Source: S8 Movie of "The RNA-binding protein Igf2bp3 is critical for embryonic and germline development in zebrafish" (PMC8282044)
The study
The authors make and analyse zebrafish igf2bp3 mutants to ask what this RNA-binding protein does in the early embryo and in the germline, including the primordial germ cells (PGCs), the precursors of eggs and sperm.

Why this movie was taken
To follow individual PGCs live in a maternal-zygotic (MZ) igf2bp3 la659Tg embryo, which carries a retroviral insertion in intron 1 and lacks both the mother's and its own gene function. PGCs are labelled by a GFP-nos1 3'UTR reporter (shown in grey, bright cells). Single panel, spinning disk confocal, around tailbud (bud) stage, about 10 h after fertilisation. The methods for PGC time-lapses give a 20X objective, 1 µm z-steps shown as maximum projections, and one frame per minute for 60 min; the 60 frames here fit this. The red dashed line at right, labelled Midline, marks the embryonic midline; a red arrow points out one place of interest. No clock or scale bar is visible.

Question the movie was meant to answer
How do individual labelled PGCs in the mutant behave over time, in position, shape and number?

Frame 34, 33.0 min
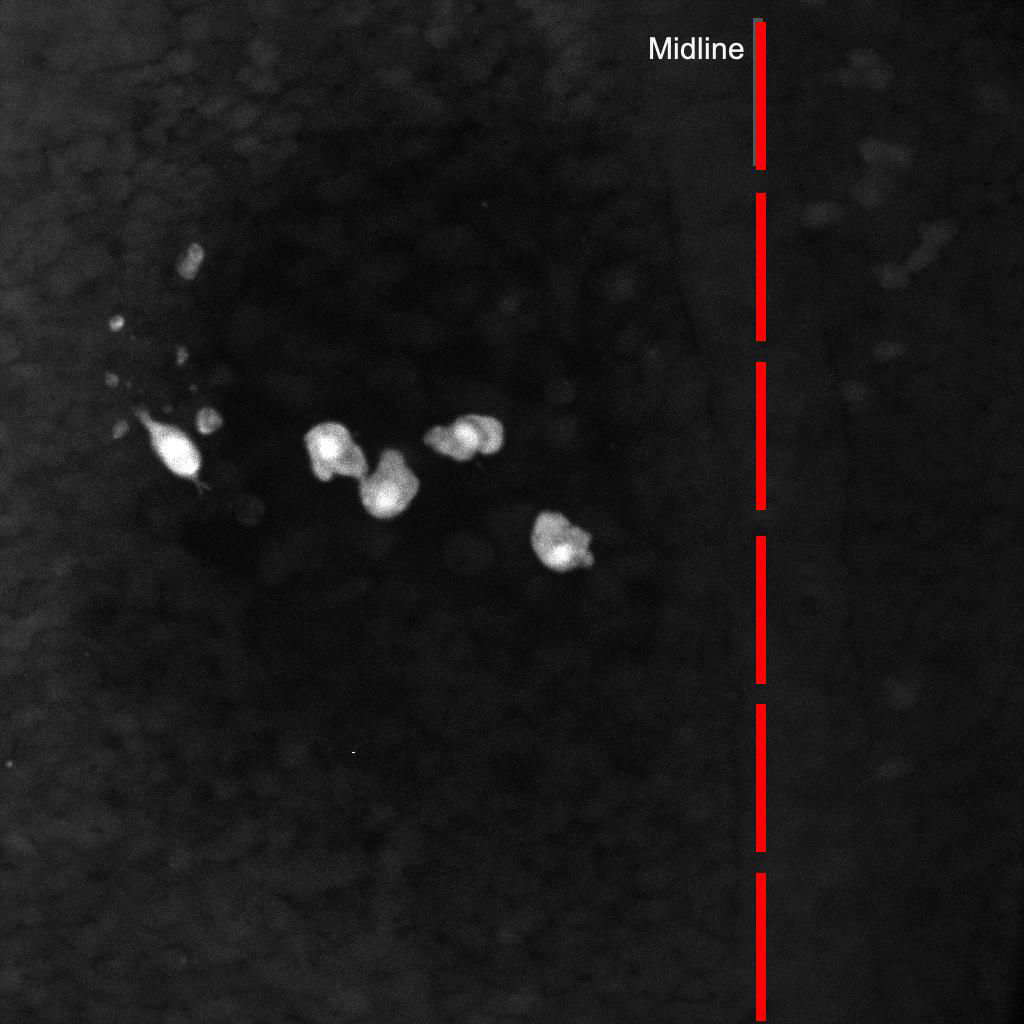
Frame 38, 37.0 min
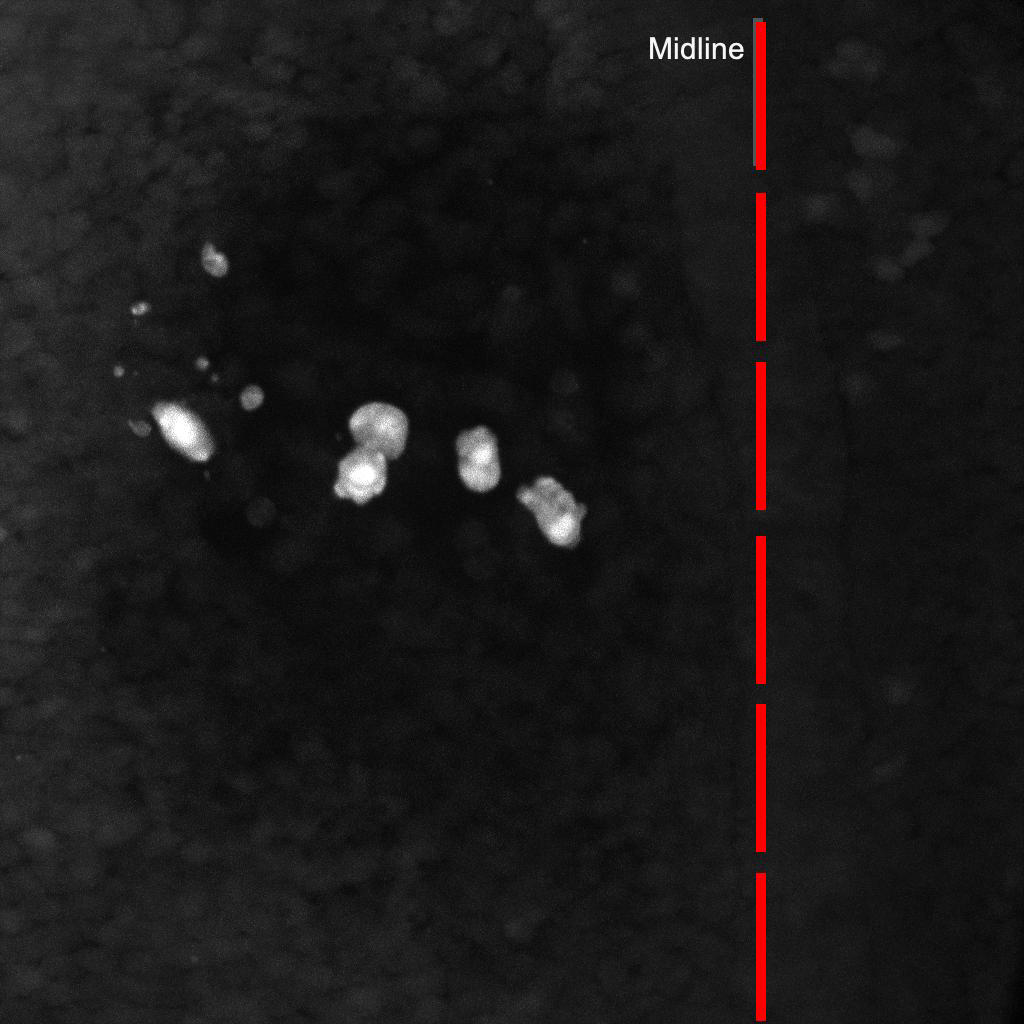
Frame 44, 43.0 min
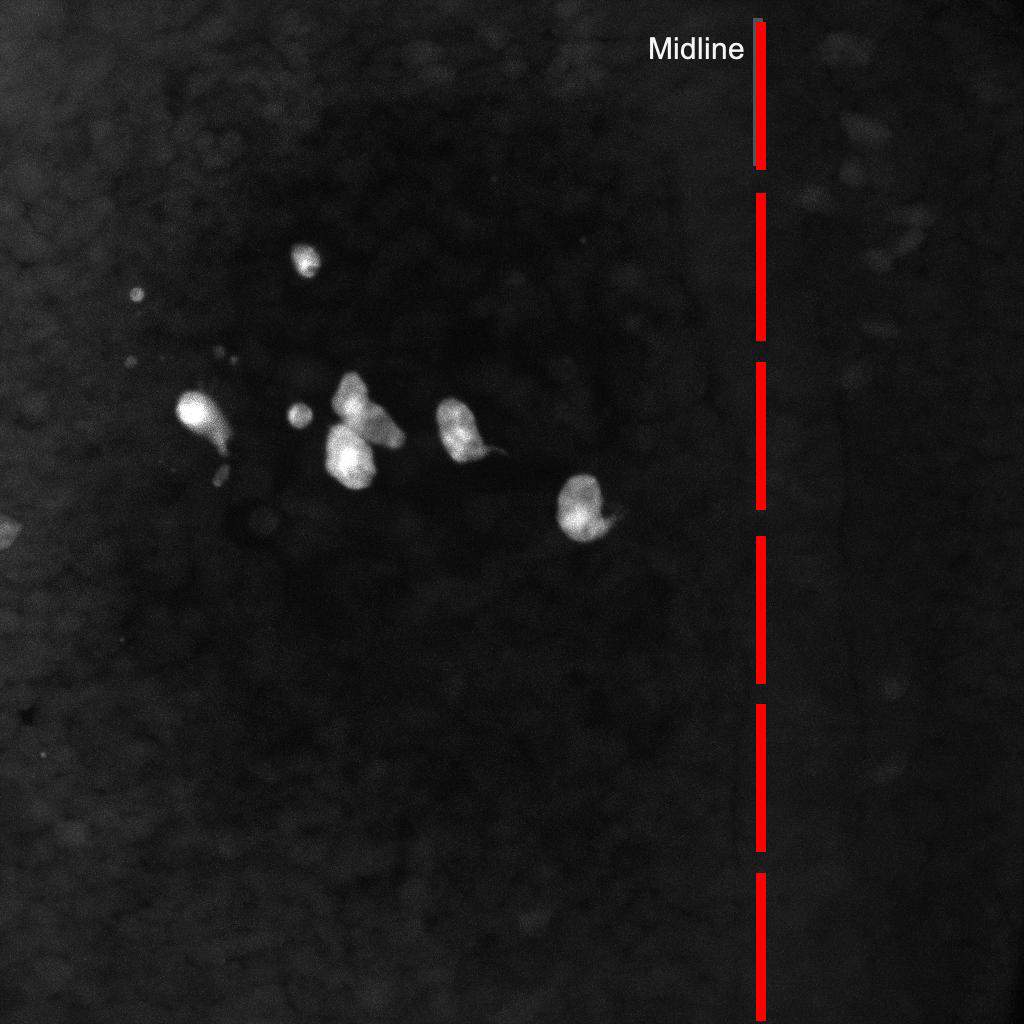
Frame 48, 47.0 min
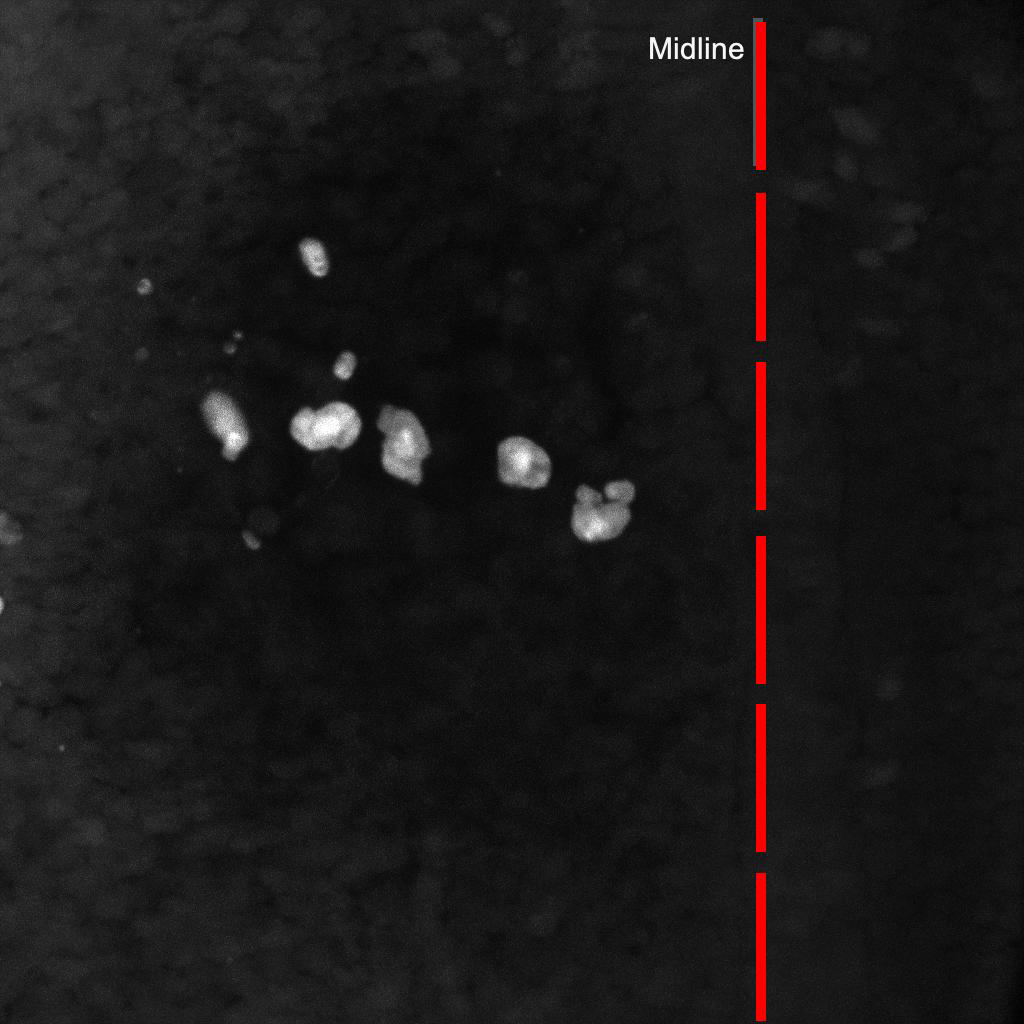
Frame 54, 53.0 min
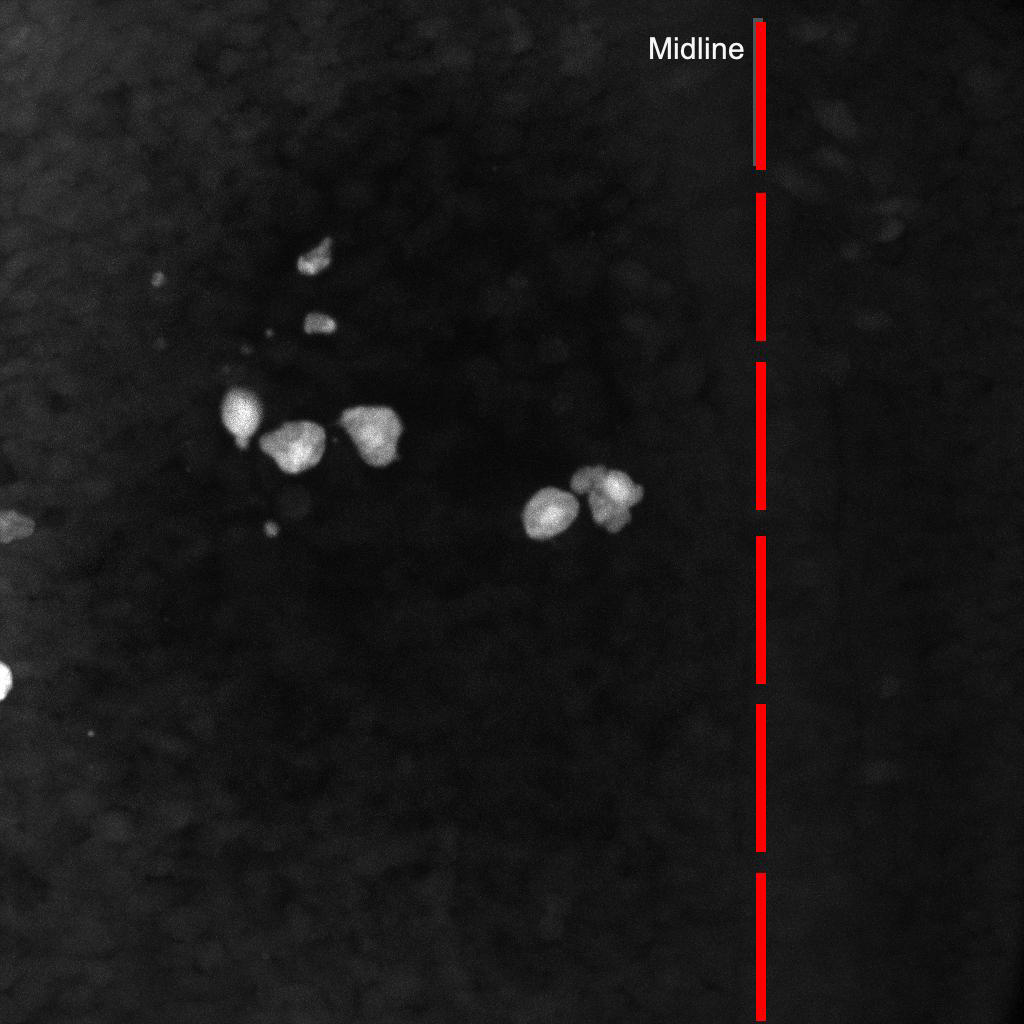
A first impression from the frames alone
Remnants move in abrupt, divergent bursts, and only the larger ones do so. The largest remnant lengthens at 37-38 min, covers about one PGC diameter medially between 38 and 40 min, rounds up and nearly stops. Over roughly 37-48 min another remnant passes around the most lateral PGC, heads along the body axis, and by 50 min is back to slow drift. The smallest specks only drift with nearby tissue. Elongation, a fast run, then rounding and arrest is odd for inert debris, and neighbours travelling different ways are hard to explain by bulk tissue flow. One possibility is pushing or transport by epithelial protrusions, which disperse apoptotic bodies in early zebrafish embryos in other work. The other is that some remnants are cell fragments that keep cortical contractility and crawl. An apparent size threshold could fit either: a minimum volume for motility, or larger targets being pushed more.

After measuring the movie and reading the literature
Germ cell fragments travel in sudden separate runs
In two mutant zebrafish embryos, 4 of 12 tracked pieces or small bodies shed near germ cells made separate multi-minute runs and then stopped instead of drifting with the tissue, but the movies cannot show whether neighbours pushed them or they crawled.

Early in the movie one germ cell of this mutant embryo is already in pieces beside the most lateral intact PGC. The question was whether pieces move in bursts of their own, and whether only large ones do. What drives them could not be tested: only germ cells are labelled, frames are a minute apart, and depth is projected away.

The bursts are real but limited to a minority: 3 of 7 tracked fragments here, and 1 of 5 small objects in S7, a second mutant embryo. After local somatic motion was subtracted, the largest piece (about 11 µm) stepped 18, 30 and 24 px/min, up to 9.7 µm/min, around 37-40 min, and then nearly stopped. It was elongated in the run and round afterwards. A 6 µm piece slid round the lateral PGC and ran along the body axis, 56 µm net in 12 min, before stopping. A third, missed by the first reader, touched a PGC, ran up the page, paused, and ran back. The intact PGC between them moved at only 1.6 px/min, so drift does not explain this. Medial PGCs do step at up to 20 px/min, so the runs are not far outside germ cell speeds.

The size rule is half right at best. None of 5 objects smaller than 265 px ran, and 4 of 7 larger ones did, so a minimum size is possible. But two pieces of nearly equal size about 50 µm apart behaved differently, and in S7 a large piece never ran, so size is not enough. Small specks are also dim and harder to track.

Shape and brightness do not decide the cause. The long axis lay along the motion in 15 of 18 fast frames for two pieces, but in 7 of 20 for the third. The bright end trailed in 20 of 38 fast frames, which is no consistent polarity. I rank pushing by unlabelled neighbours first (about 45%), because epithelial arms push and disperse apoptotic targets in zebrafish embryos. Crawling is a serious rival (about 27%), at speeds like stable-bleb cells. Riding in a somatic engulfer, or contact with PGCs, are less likely.

The source paper reports that mutant PGCs fragment and scatter, links this to cell death, and shows this embryo at 20 min intervals. It tracks whole PGCs only. The run-and-stop kinetics are unreported there as far as I read, but dispersal of dying-cell remnants is a known kind of event. Labelled somatic membranes, a death marker and a PGC-only myosin block would decide.

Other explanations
1. Fragments keep contractility and crawl, about 27%. For: long axis aligned with motion in 15 of 18 fast frames of A and C; B's bright end trails in 9 of 9 fast frames from 47 to 56, through a turn; speed like stable-bleb cells in the embryo, 8.5 µm/min. Against: over all fast frames the bright end trails in only 20 of 38 (B 15 of 20, A 2 of 8, C 3 of 10), i.e. no consistent polarity; B's axis is aligned in 7 of 20, as by chance; pushing would also stretch a fragment.
2. Fragments ride inside motile somatic cells that engulfed them, about 13%. For: rests, rounding, compact dumbbells. Against: stretching into tails; no host outline seen.
3. Contact with PGCs or squeezing through gaps, about 10%. For: C follows the lateral PGC's edge; B touches a PGC before running up the page (2 of 4 runners). Against: A starts about 50 µm from the lateral PGC.
4. Artefact (drift, identity swap, depth), about 5%. Drift is excluded; A's run is unobstructed in every frame. Depth change may add brightness but not 20-56 µm lateral moves.

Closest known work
PMC13522565 (passages opened), nearest: epithelial arms push apoptotic targets in zebrafish embryos, causing movement and dispersal without target motility. Same: remnants of dying cells move and disperse in an early fish embryo. Differs: mainly Bax-induced death, younger embryos, labelled epithelium, no PGC remnants in the passages read. What is left as new: run-and-stop kinetics of PGC remnants, in 4 of 12 objects from two mutant embryos. The earlier study it cites for this was not found in the open collection.
PMC4328143 (passages opened): contractile stable-bleb cells move at 8.5 µm/min in the embryo and 17 µm/min in confinement. Same: similar speed and elongated shape. Differs: whole live cells; passages returned report no crawling fragments.
PMC8260996 (opened by search words): review of PGC migration; only reference entries were returned, nothing on motile PGC fragments.
PMC10110502 (not opened; abstract opening only): PGC protrusion type by tissue, not fragments.

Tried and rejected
Bulk flow or stage drift (subtracted; lateral PGC slow). Size as a sufficient condition (R, P and 'top' do not run); size as a necessary condition could not be rejected (0 of 5 small objects ran). Elongation as a requirement (B runs round). Brightness polarity as proof of crawling (trailing in 20 of 38). Small-object counts across movies as a wild-type control (drawn tracks, different scaling). Speed advantage over PGCs in general: medial PGCs also step at a median of 9.6 and up to 20 px/min, so runs are not far outside PGC speeds. C's 27 px jump at frame 24 and P's single 23 px step at frame 46 in S7 discarded as likely identity errors.

